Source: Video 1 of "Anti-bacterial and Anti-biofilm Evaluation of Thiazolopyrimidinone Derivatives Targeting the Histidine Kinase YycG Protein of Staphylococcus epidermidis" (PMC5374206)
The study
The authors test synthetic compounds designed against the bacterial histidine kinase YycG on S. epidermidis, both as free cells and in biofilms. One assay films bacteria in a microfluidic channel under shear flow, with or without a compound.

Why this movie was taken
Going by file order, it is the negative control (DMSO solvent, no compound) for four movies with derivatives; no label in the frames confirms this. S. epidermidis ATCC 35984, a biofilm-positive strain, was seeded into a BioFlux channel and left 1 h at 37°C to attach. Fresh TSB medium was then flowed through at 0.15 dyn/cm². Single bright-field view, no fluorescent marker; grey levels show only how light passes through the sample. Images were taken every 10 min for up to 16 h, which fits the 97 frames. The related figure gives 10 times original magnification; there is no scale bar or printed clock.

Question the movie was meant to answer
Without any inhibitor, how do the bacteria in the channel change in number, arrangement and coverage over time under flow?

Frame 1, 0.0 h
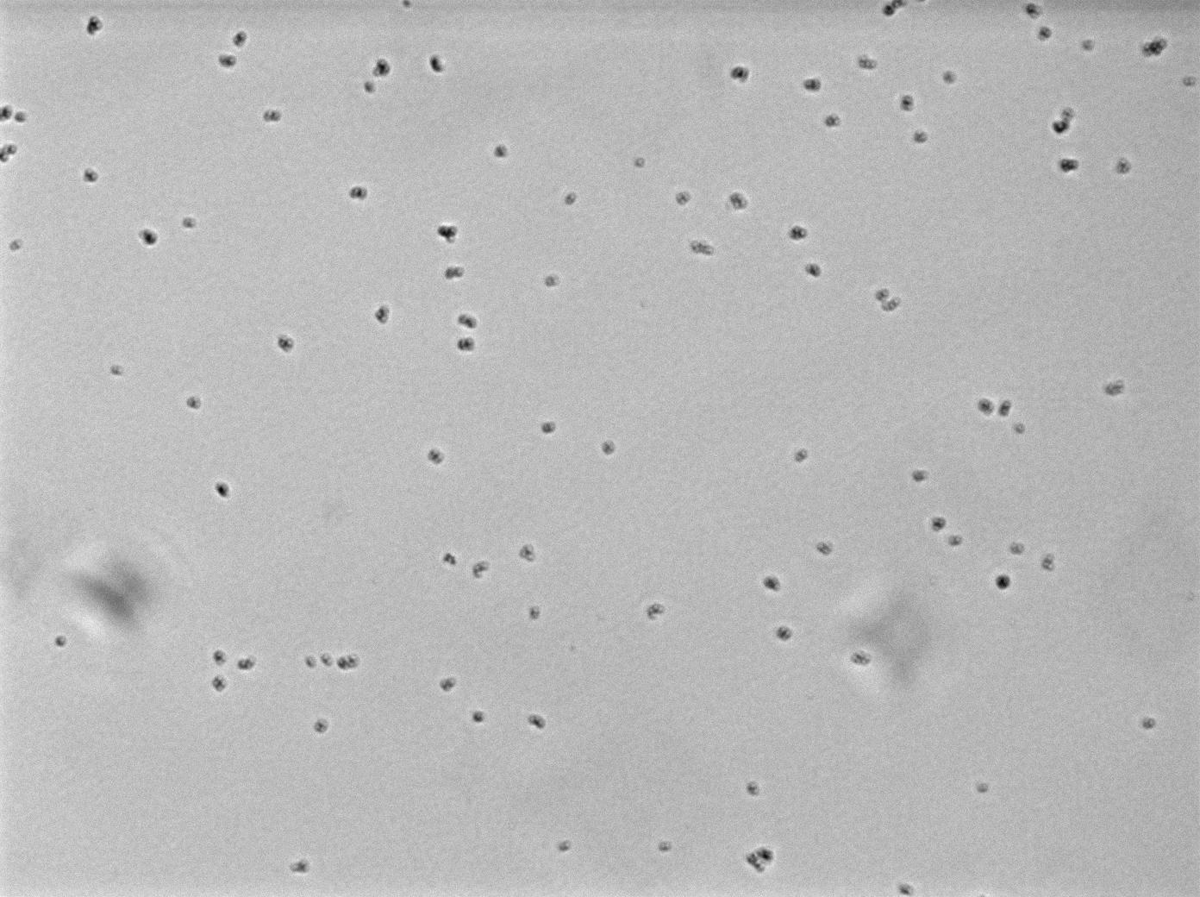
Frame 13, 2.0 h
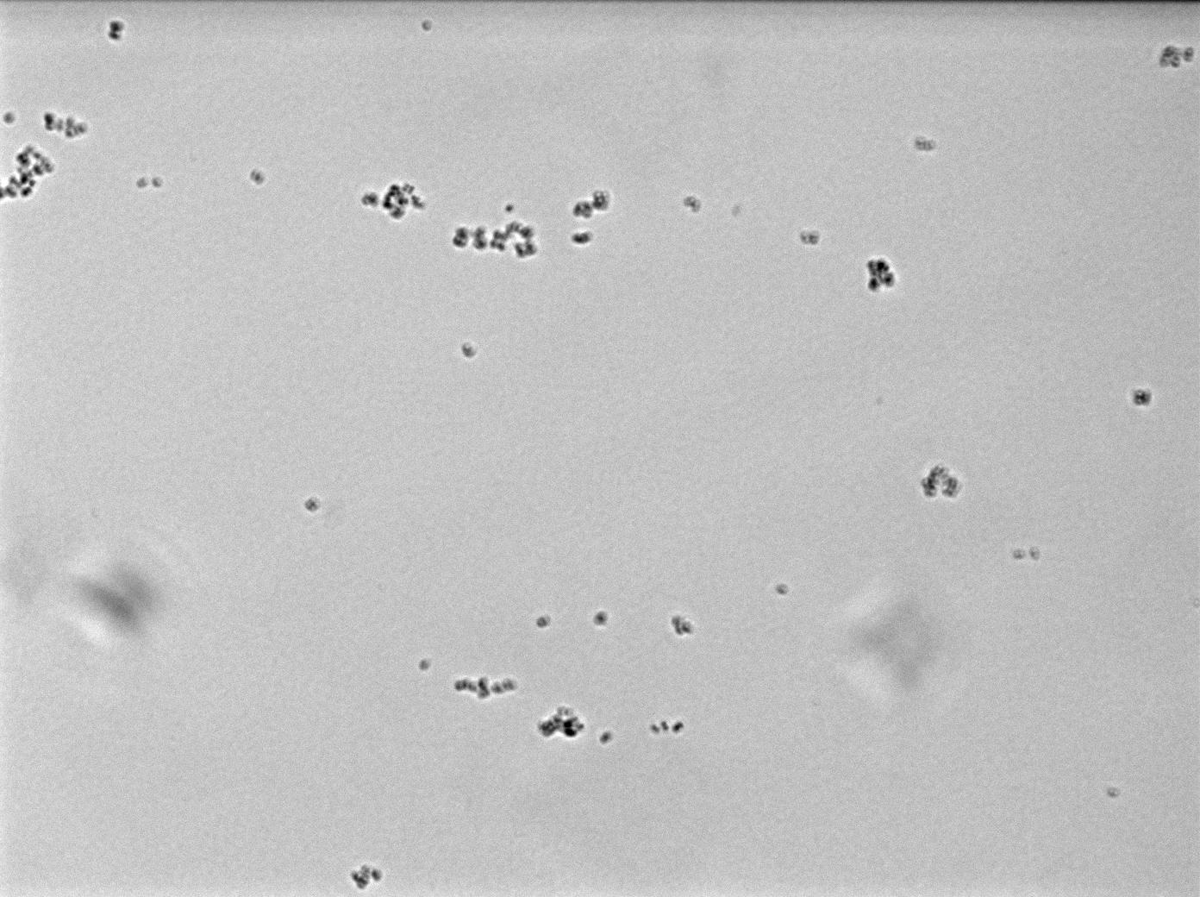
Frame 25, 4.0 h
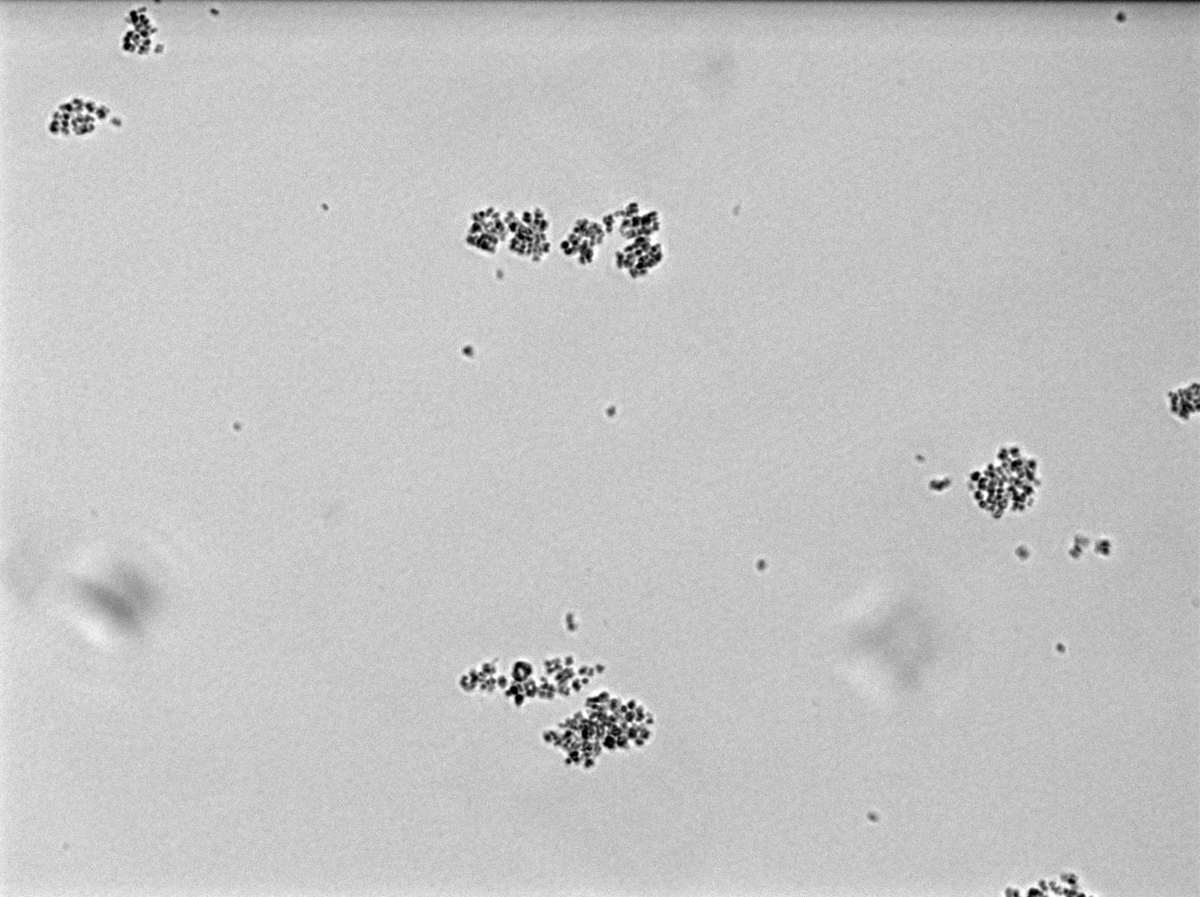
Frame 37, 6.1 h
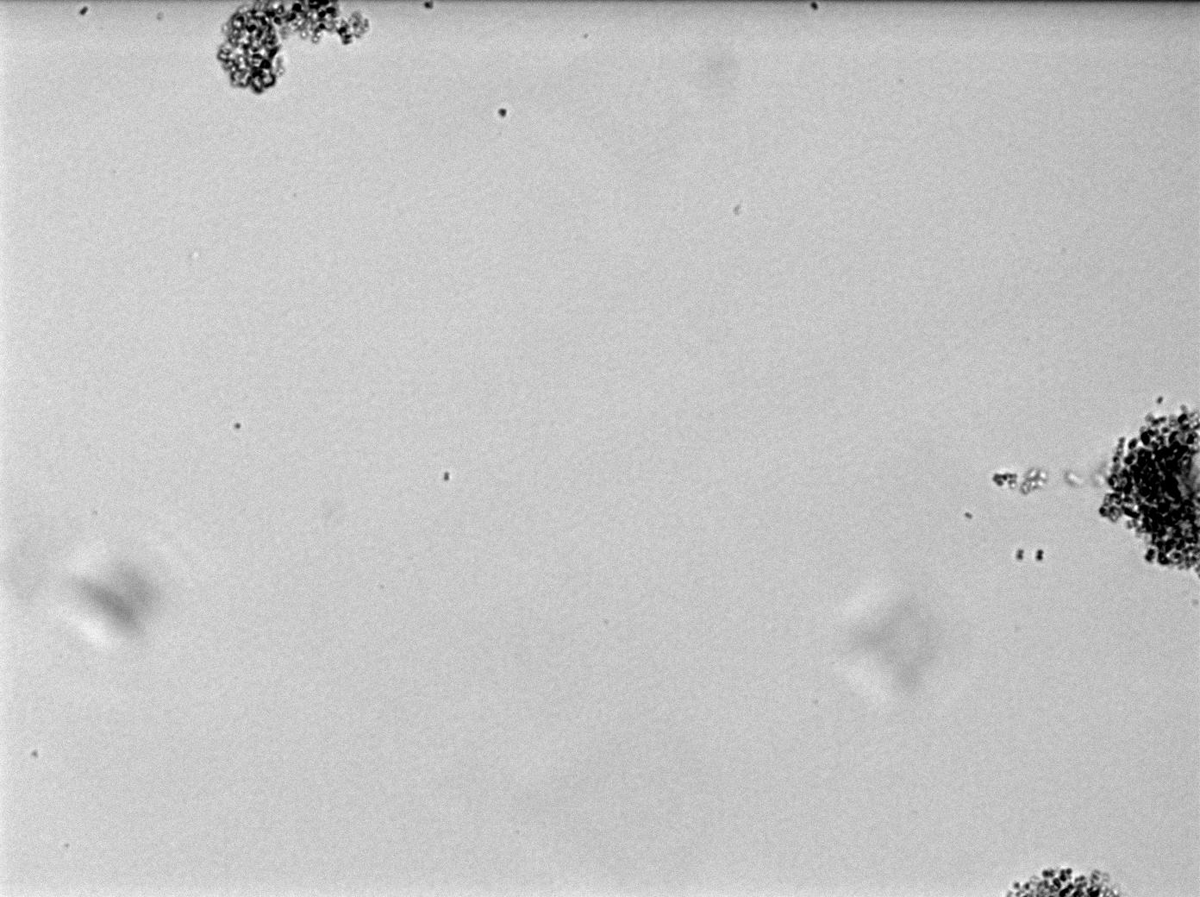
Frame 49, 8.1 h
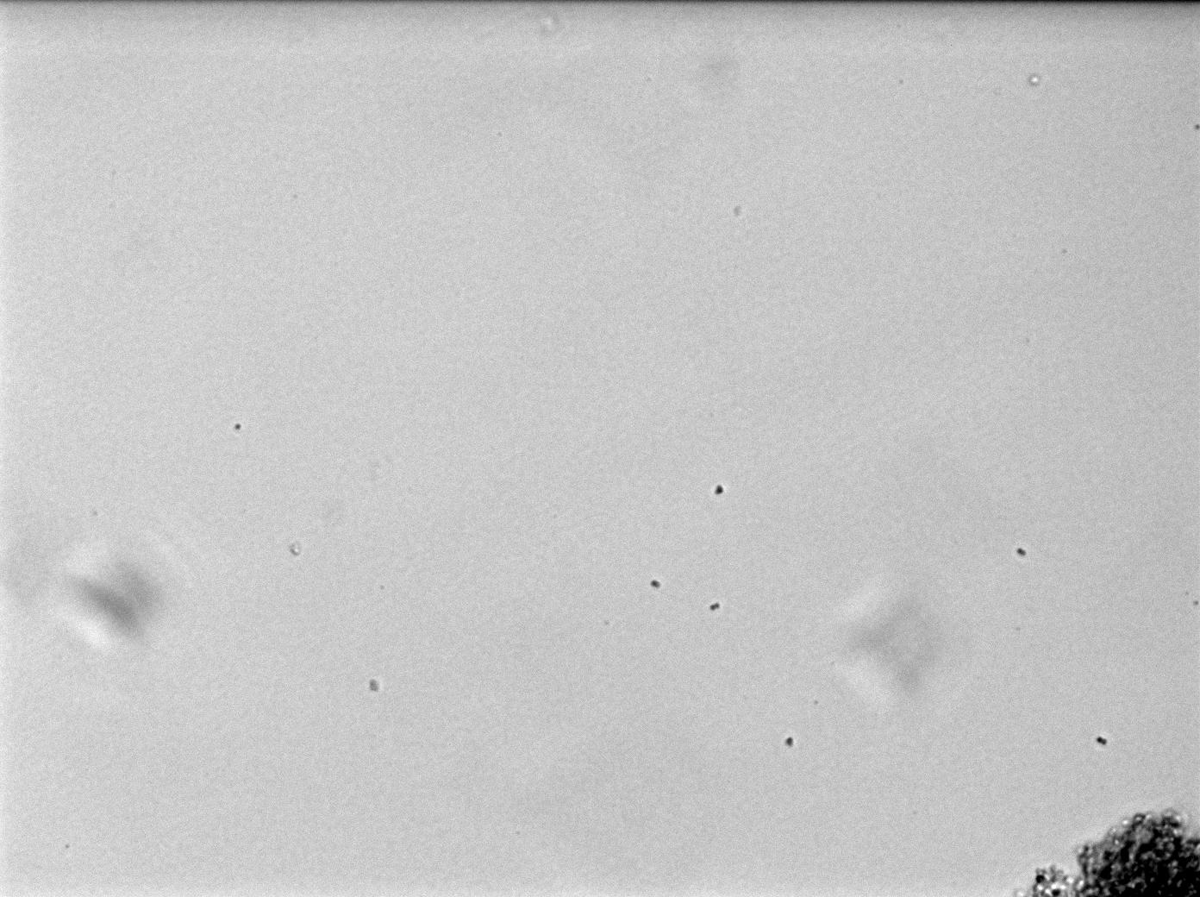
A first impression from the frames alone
Two founders hold the wall for 5-8 h without ever forming a colony, and seem to keep one anchored cell while shedding the other. Seen: a body occupies the same spot beside the downstream colony in essentially every sampled frame from 0.0 to 8.1 h, yet never exceeds about four cells. A second site is occupied from 0.0 to about 5.4 h with one to three cells. Over the same period neighbours reach tens of cells and are torn away. At the first site, detached cocci repeatedly appear just downstream (2.0-3.5 h and 6.4-6.7 h). A body farther along that row became a small cluster by 4.5-4.9 h, so cells there can grow and cohere. Inference: one cell of each division may keep the wall bond while its daughter, born with fresh wall and little surface contact, is released. The best-anchored lineages would then be those that fail to build biomass and act as long-lived sources of dispersing cells. Known from other work: ica expression can switch reversibly through IS256 insertion, so variable cohesion between lineages is an alternative. The site could also be refilled by new arrivals, or the resident could be a slow-growing cell with unrelated neighbours drifting in.

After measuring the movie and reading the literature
One anchored bacterium keeps dividing and losing daughters
In a flow channel, 1 of about 37 tracked staphylococcus starting sites stayed occupied for some eight hours, growing at nearly the rate of its neighbours yet staying tiny, because new cells kept separating from it and creeping away downstream.

Not testable here: which physical cell stays, wall age, adhesin or cohesion; and the treated movies cannot test shedding because cells hardly grow. One claim of the first reader, that the best-anchored lineages fail to build biomass, came out against.

The movie is the solvent control. At the downstream site a body sits in 50 of 50 frames before an aggregate hides it, within about 11 px along the flow. Its darkness is a sawtooth. In the longer rises it doubles in 39-51 min, near the 46 min of two neighbouring colonies, so it is not a slow cell, although two stretches are slower. It drops nine times. At four of nine, resident plus new downstream body equals 1.03-1.46 times the earlier mass; at a fifth, what it loses the adjacent body gains; four have no visible partner. Separated cells creep along the wall, so they are not freed at once.

I then ran the same test on the other founders. Of 39 tracks held at least seven frames, two lie on a wall smudge. Over 60 drops, a balanced new body appears downstream nine times and upstream never; new downstream bodies come at 18% of drops and 5.5% of other steps. This supports division with separation. But 51 of 60 drops have no balanced partner, and flow would put drifting cells downstream too. Four of the nine balanced events belong to this site; five other founders have one each. Repeated release is therefore shown for 1 of about 37 founders, and I claim no wider group. Luck is a fair reason why this one lasted.

The upstream site was misread: it released one daughter at 3.5-3.8 h, then built a small cluster lost at 5.5 h.

Two large colonies also had an almost stationary upstream edge, so firm anchoring and colony building coexist. In the four treated movies 28-55 founders hold to frame 49, which fits loss being tied to growth, but compounds may change the surface.

The source paper's text and Figures 3 and 4, Image1 and tables do not report it. The nearest paper I opened describes P. aeruginosa lineages where one daughter stays and one detaches; Caulobacter does so by a holdfast, E. coli attaches asymmetrically, and S. aureus structures shed and roll at colony scale. What is left as new is one serial example in a non-motile coccus: a modest new case of a known kind.

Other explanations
(1) Site emptied and refilled by drifting cells: about 0.05. Against: sawtooth never at zero, mass balance, low occupancy. For: 10-min gaps.
(2) Sticky wall patch, compatible with division: about 0.35. For: the resident wanders about 11 px in x; one site of about 37. Untested: late frames too crowded.
(3) Old-wall cell retained, new-wall daughter released: about 0.25. Untested: wall age is invisible here; flow direction alone makes the downstream sibling the one that leaves.
(4) Low cohesion between siblings (for example ica/PIA variation): about 0.2. Against: a downstream body in the same row becomes a cluster. Untested: no marker.
(5) Slow resident with unrelated neighbours: about 0.03. Against: 39-51 min doubling.
(6) Luck, the tail of general loss, as the reason this one lasted longest: about 0.4; n=1 cannot separate it from special anchoring.
(7) Photometric or focus change as cause of some drops: likely for some drops elsewhere (51 of 60 without partner), not for the 4 balanced ones at site 1.

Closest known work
Nearest: PMC7042694 (opened in passages), P. aeruginosa 'one-legged' division nodes, one daughter staying and one detaching, with a divide-detach model. Same: the family pattern. Left as new: one serial example in a non-motile coccus, with separated cells creeping along the wall.
PMC6554397 (opened in passages): Caulobacter mother stays by its holdfast and the daughter leaves or lands downstream; differs by built-in polar asymmetry.
PMC11263347 (opened in passages): E. coli dividers attach asymmetrically under flow, non-dividers firmly; here the best-held body keeps dividing.
PMC5856753 (opened in passages): stronger old-pole adhesion in rods; analogy only.
PMC6637047 (opened in passages): S. aureus structures at 0.45 dyn/cm² shed cells and roll downstream; colony scale, no founder lineage.
PMC8426923 (opened in passages): S. aureus single-cell growth on agarose, no flow.
Searches found no staphylococcal founder-level report; titles and abstracts of open papers only.

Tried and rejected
A check returned nothing; replaced by a check. Late-frame sticky-spot check uninformative. Bottom-colony edge measure contaminated by a neighbour at the box edge and not used. Apparent long survivors at (737,201), (106,597), (871,632) and (902,669) judged static marks or wall smudge. My earlier statement that serial release recurs at a few other founders was by eye from kymographs; the automatic test finds 2 or more balanced splits only at site 1, so it is withdrawn. Survival counts are lower bounds, since tracks also end when colonies grow or merge. Treated movies cannot separate lack of growth from a compound effect on the surface.

